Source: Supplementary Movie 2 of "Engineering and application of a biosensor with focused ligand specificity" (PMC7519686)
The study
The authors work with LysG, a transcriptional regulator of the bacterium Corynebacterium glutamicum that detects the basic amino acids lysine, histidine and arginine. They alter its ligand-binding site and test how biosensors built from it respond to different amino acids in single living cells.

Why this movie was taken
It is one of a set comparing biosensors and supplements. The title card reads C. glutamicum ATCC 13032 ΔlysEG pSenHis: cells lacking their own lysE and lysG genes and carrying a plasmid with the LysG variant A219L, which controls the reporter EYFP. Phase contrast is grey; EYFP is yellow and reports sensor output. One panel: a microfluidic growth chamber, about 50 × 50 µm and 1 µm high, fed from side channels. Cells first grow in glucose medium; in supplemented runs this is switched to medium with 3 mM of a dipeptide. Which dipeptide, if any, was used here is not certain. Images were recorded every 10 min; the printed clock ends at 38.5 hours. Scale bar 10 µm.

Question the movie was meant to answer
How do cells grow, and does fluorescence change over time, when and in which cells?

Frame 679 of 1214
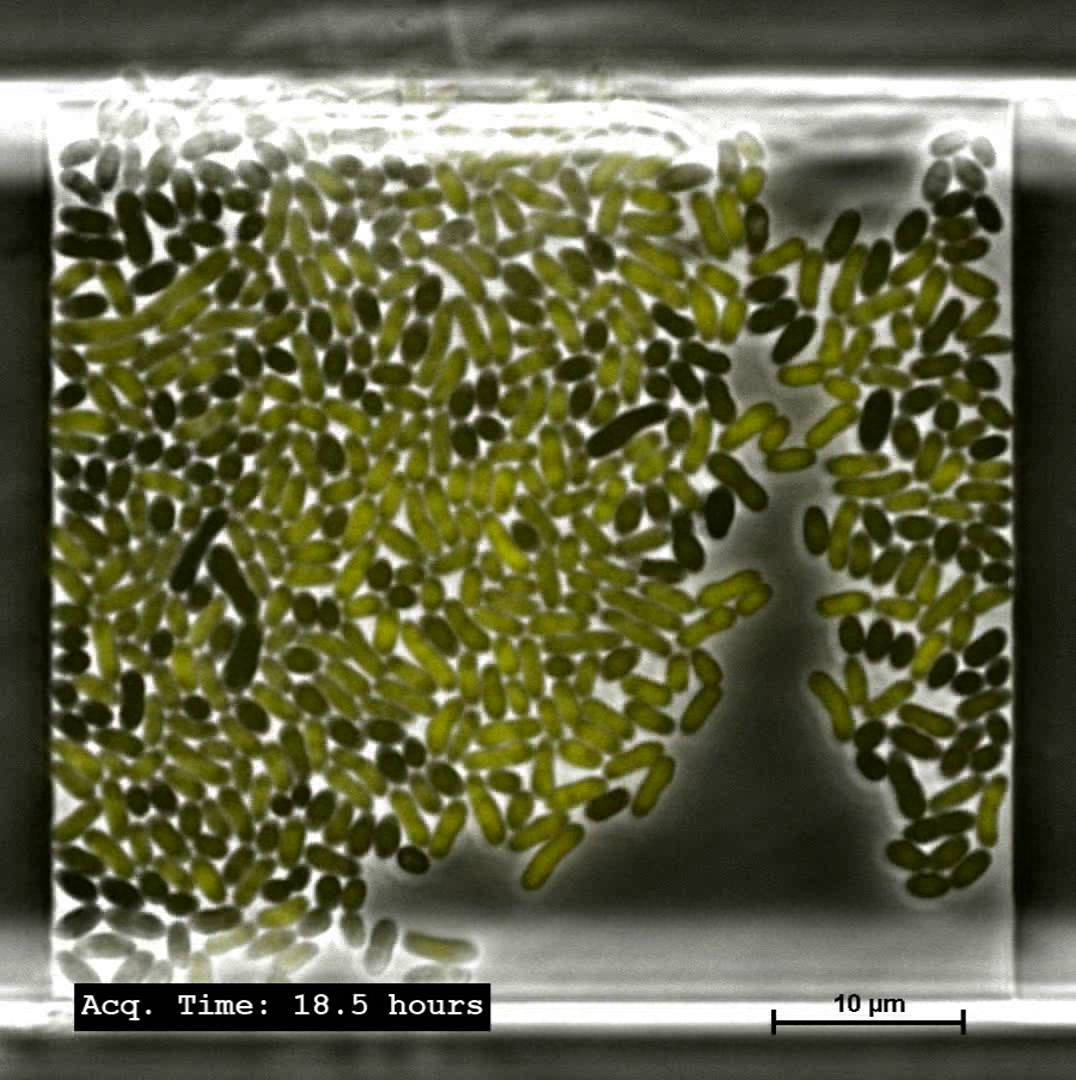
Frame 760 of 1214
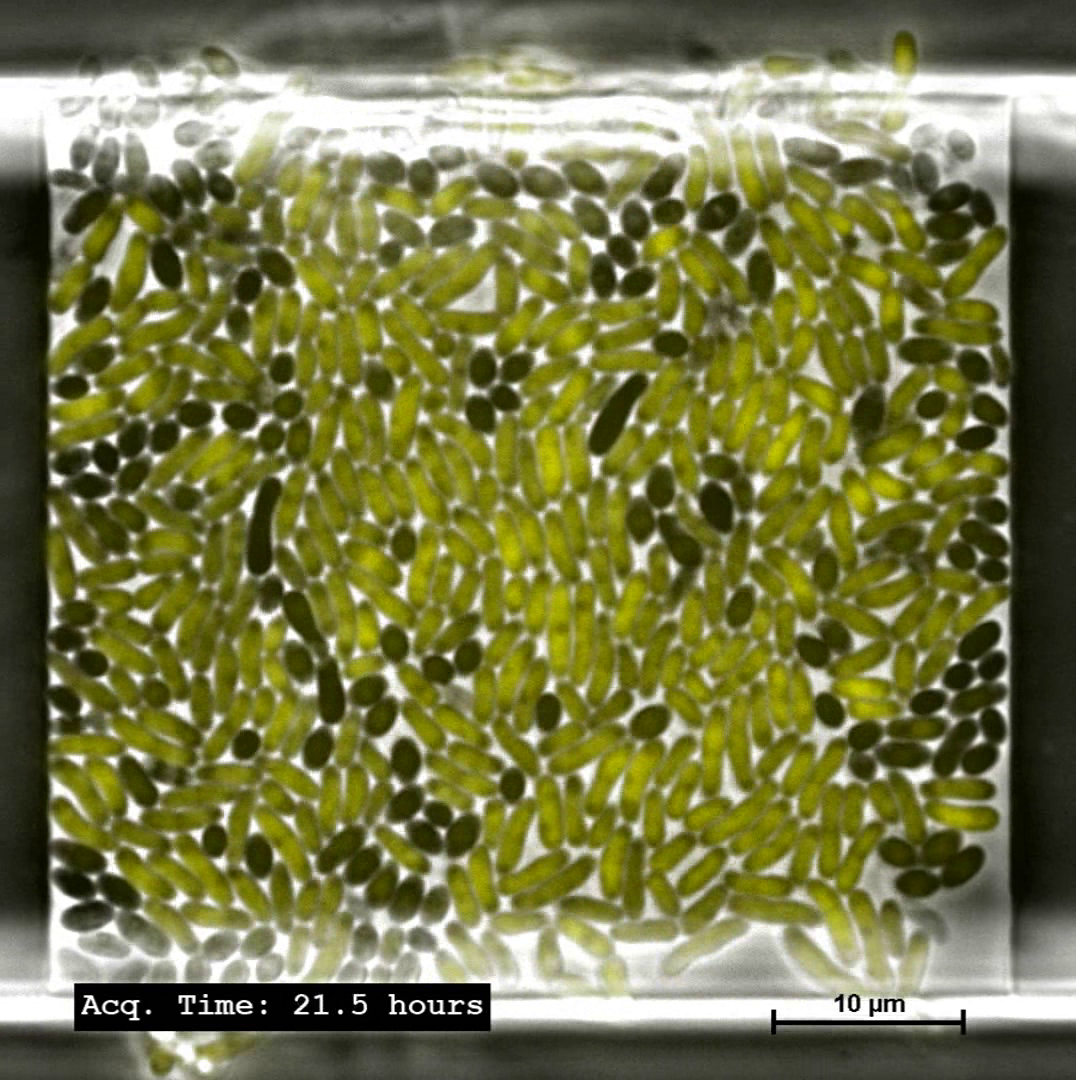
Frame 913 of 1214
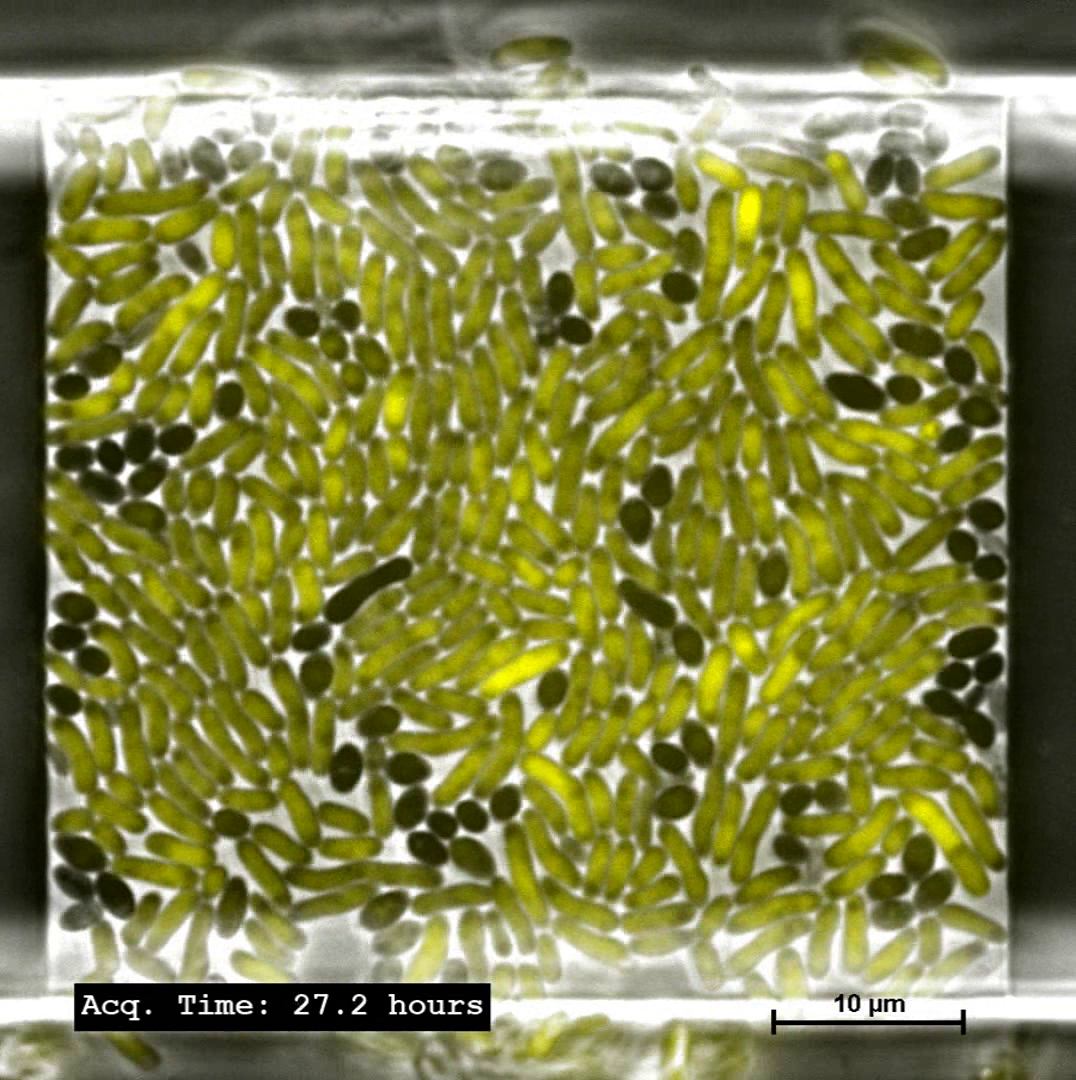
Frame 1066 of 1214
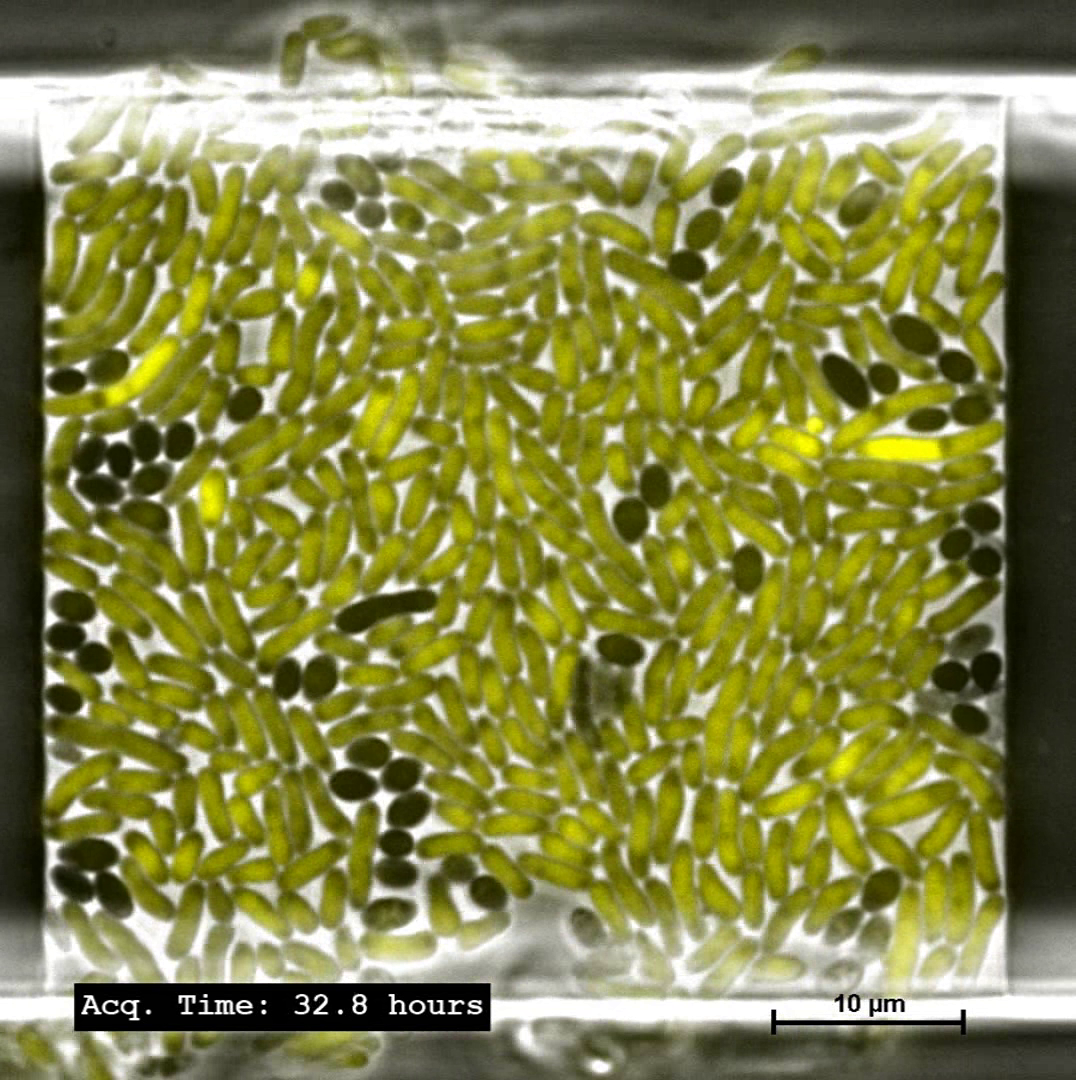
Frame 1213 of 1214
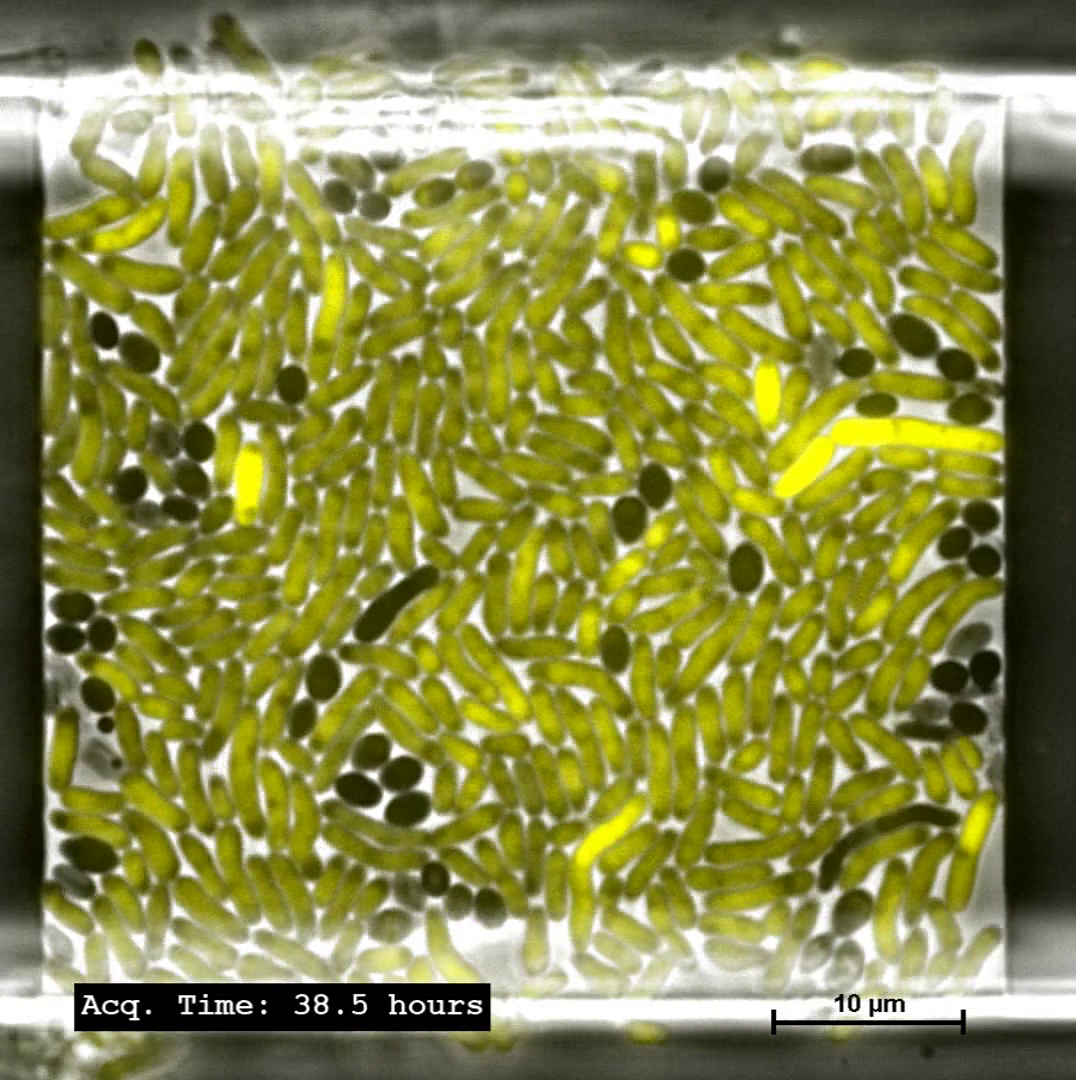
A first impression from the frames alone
Arrested cells seem pinned in place for about ten hours inside a growing, outward-flowing population. Several arrested interior cells keep nearly the same chamber position from 27.8 to 38.5 hours. The long dark rod turns but hardly travels, individual ovals near the midline shift by roughly a cell length or less, and the lower-left cluster persists although it lies well off the midline. Growing neighbours should carry passive cells toward the channels, and an offset from the midline should increase with each doubling. Staying put is expected only close to the midline stagnation line or beside a side wall. Arrested cells may therefore adhere to, or be wedged by swelling between, the floor and ceiling of the 1 µm chamber. Alternatively, the responders grow much more slowly than the notes assume, in which case the EYFP plateau would be weak evidence for synthesis balancing dilution. Either answer changes the reading. It would also mean that dark cells are retained rather than simply washed out, which biases late counts.

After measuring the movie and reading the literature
Widest non-growing bacteria barely move while neighbours flow
After an arginine dipeptide was added, some bacteria stayed dark and became wide; most were eventually lost or crept along, but 5 of 35 away from the side walls stayed within half a micrometre for about ten hours while growing neighbours streamed past.

The tests that would settle the cause, cell height, a taller chamber or a non-stick surface, cannot be run on this movie. What follows is position and width only.

After the switch to Arg-Ala, part of this C. glutamicum population turns yellow and grows, and part stays dark and rounds up. The first reader saw some dark cells stay put for ten hours. Some do, but a minority: of 35 interior dark cells, 14 are still followed at the end and 5 have shifted less than 0.5 um; more than 5 um from the midline, 3 of 29. The fixed ones include the near-midline pair and two members of the lower-left cluster, in place for up to 16-19 hours. They are the same cells throughout, and the chamber wall drifts only 0.16 um. The rod turns and moves 1.7 um, and other cluster members move 1-3 um.

Their neighbours are not still. Bright cells are rearranged around the pair from one picture to the next and move roughly 0.6-1 um per 20 minutes at all distances from the midline, an approximate figure. Midline stagnation alone therefore fails.

Width separates mobile from immobile dark cells. All 13 of the widest (1.45 um or more) step less than 0.15 um, against 1 of 8 narrow ones. The correlation is -0.86 in 25 cells and persists away from the midline, in 7 isolated cells, and after allowing for dark neighbours. It is weak in the first hours after the switch. Bright cells are about 0.96 um wide and the chamber is nominally 1 um high, so wedging is my preferred cause, at about 55%; adhesion that rises with time since arrest is not excluded.

The other two testable movies support less. Width and mobility correlate in pSenLys Arg-Ala (-0.46, 60 cells) and Lys-Ala (-0.56, 47 cells), but 3 of 57 and 0 of 28 interior cells stay within 0.5 um, and in 9 isolated Arg-Ala cells width has no effect. Three further movies lack a suitable mixture and were judged by overview.

The reader's alternative is also partly right: outward flow weakens after the switch and again late, which prolongs retention. It does not settle the EYFP plateau.

The source shows dark ovals and two peaks and suggests arginine affects growth; I found nothing on pinning. The nearest paper opened describes dormant cells among growers in like chambers. What remains new is that immobility tracks cell width. A bias in late counts is plausible but unmeasured.

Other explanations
1. Surface adhesion, perhaps growing with time since arrest (about 25%): pins cells and lets the rod pivot. It gives the width link only if width and adhesion rise together. Not excluded.
2. Mutual support in dark clusters (contributor, about 10% as main cause): not seen in this movie (neighbours-step rho -0.14, p=0.50), but present in Movie 8 (-0.49, p=0.001).
3. Midline stagnation or side-wall shelter (about 5% as main cause): helps many wall cells, but 3 of 29 cells >5 um off the midline still move <0.5 um, and bright cells at all positions move 0.6-1 um per 20 min.
4. Slow responder growth (about 5% alone): partly true. Flow weakens after the switch and again late, which lengthens retention. Neighbours still move several times more per step than wide dark cells.
5. Replacement, stage drift, repeated pictures: rejected.

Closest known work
PMC4625966 (opened, passages) is the nearest: same institute and organism, 1 um high chambers, non-growing dormant cells among dividing ones, and the remark that growers overgrow non-dividers. Left as new: wide arrested cells keep their place, and mobility falls with width.
PMC7519686 (source, opened, passages): same movie and two-peaked response; no movement or width analysis found.
PMC13170230 (search abstract only): confinement narrower than S. aureus hinders growth and migration; different species and geometry.
PMC5856753 (search abstract only): polar adhesion shapes rod microcolonies; bears on the adhesion rival.
PMC8517191 (search abstract only): C. glutamicum colonies after pH stress; pinning not mentioned.
Title and abstract searches found no direct report; they do not cover full texts.

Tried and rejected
Patch correlation first gave no output and was redone; bright match scores are modest, so bright speeds are approximate and absolute growth rates are not claimed. First brightest-cell tracking gave 0.72 um/20 min with possible mismatches and retained debris; refined by features. Pooled steps in checks count the same cell many times; replaced by per-cell tests. The link limit drops fast movers, so losses are uncertain and steps of narrow cells are underestimated. Width loses support in Movie 6 isolated cells and in early hours. The broad claim that arrested cells in general are pinned was dropped.

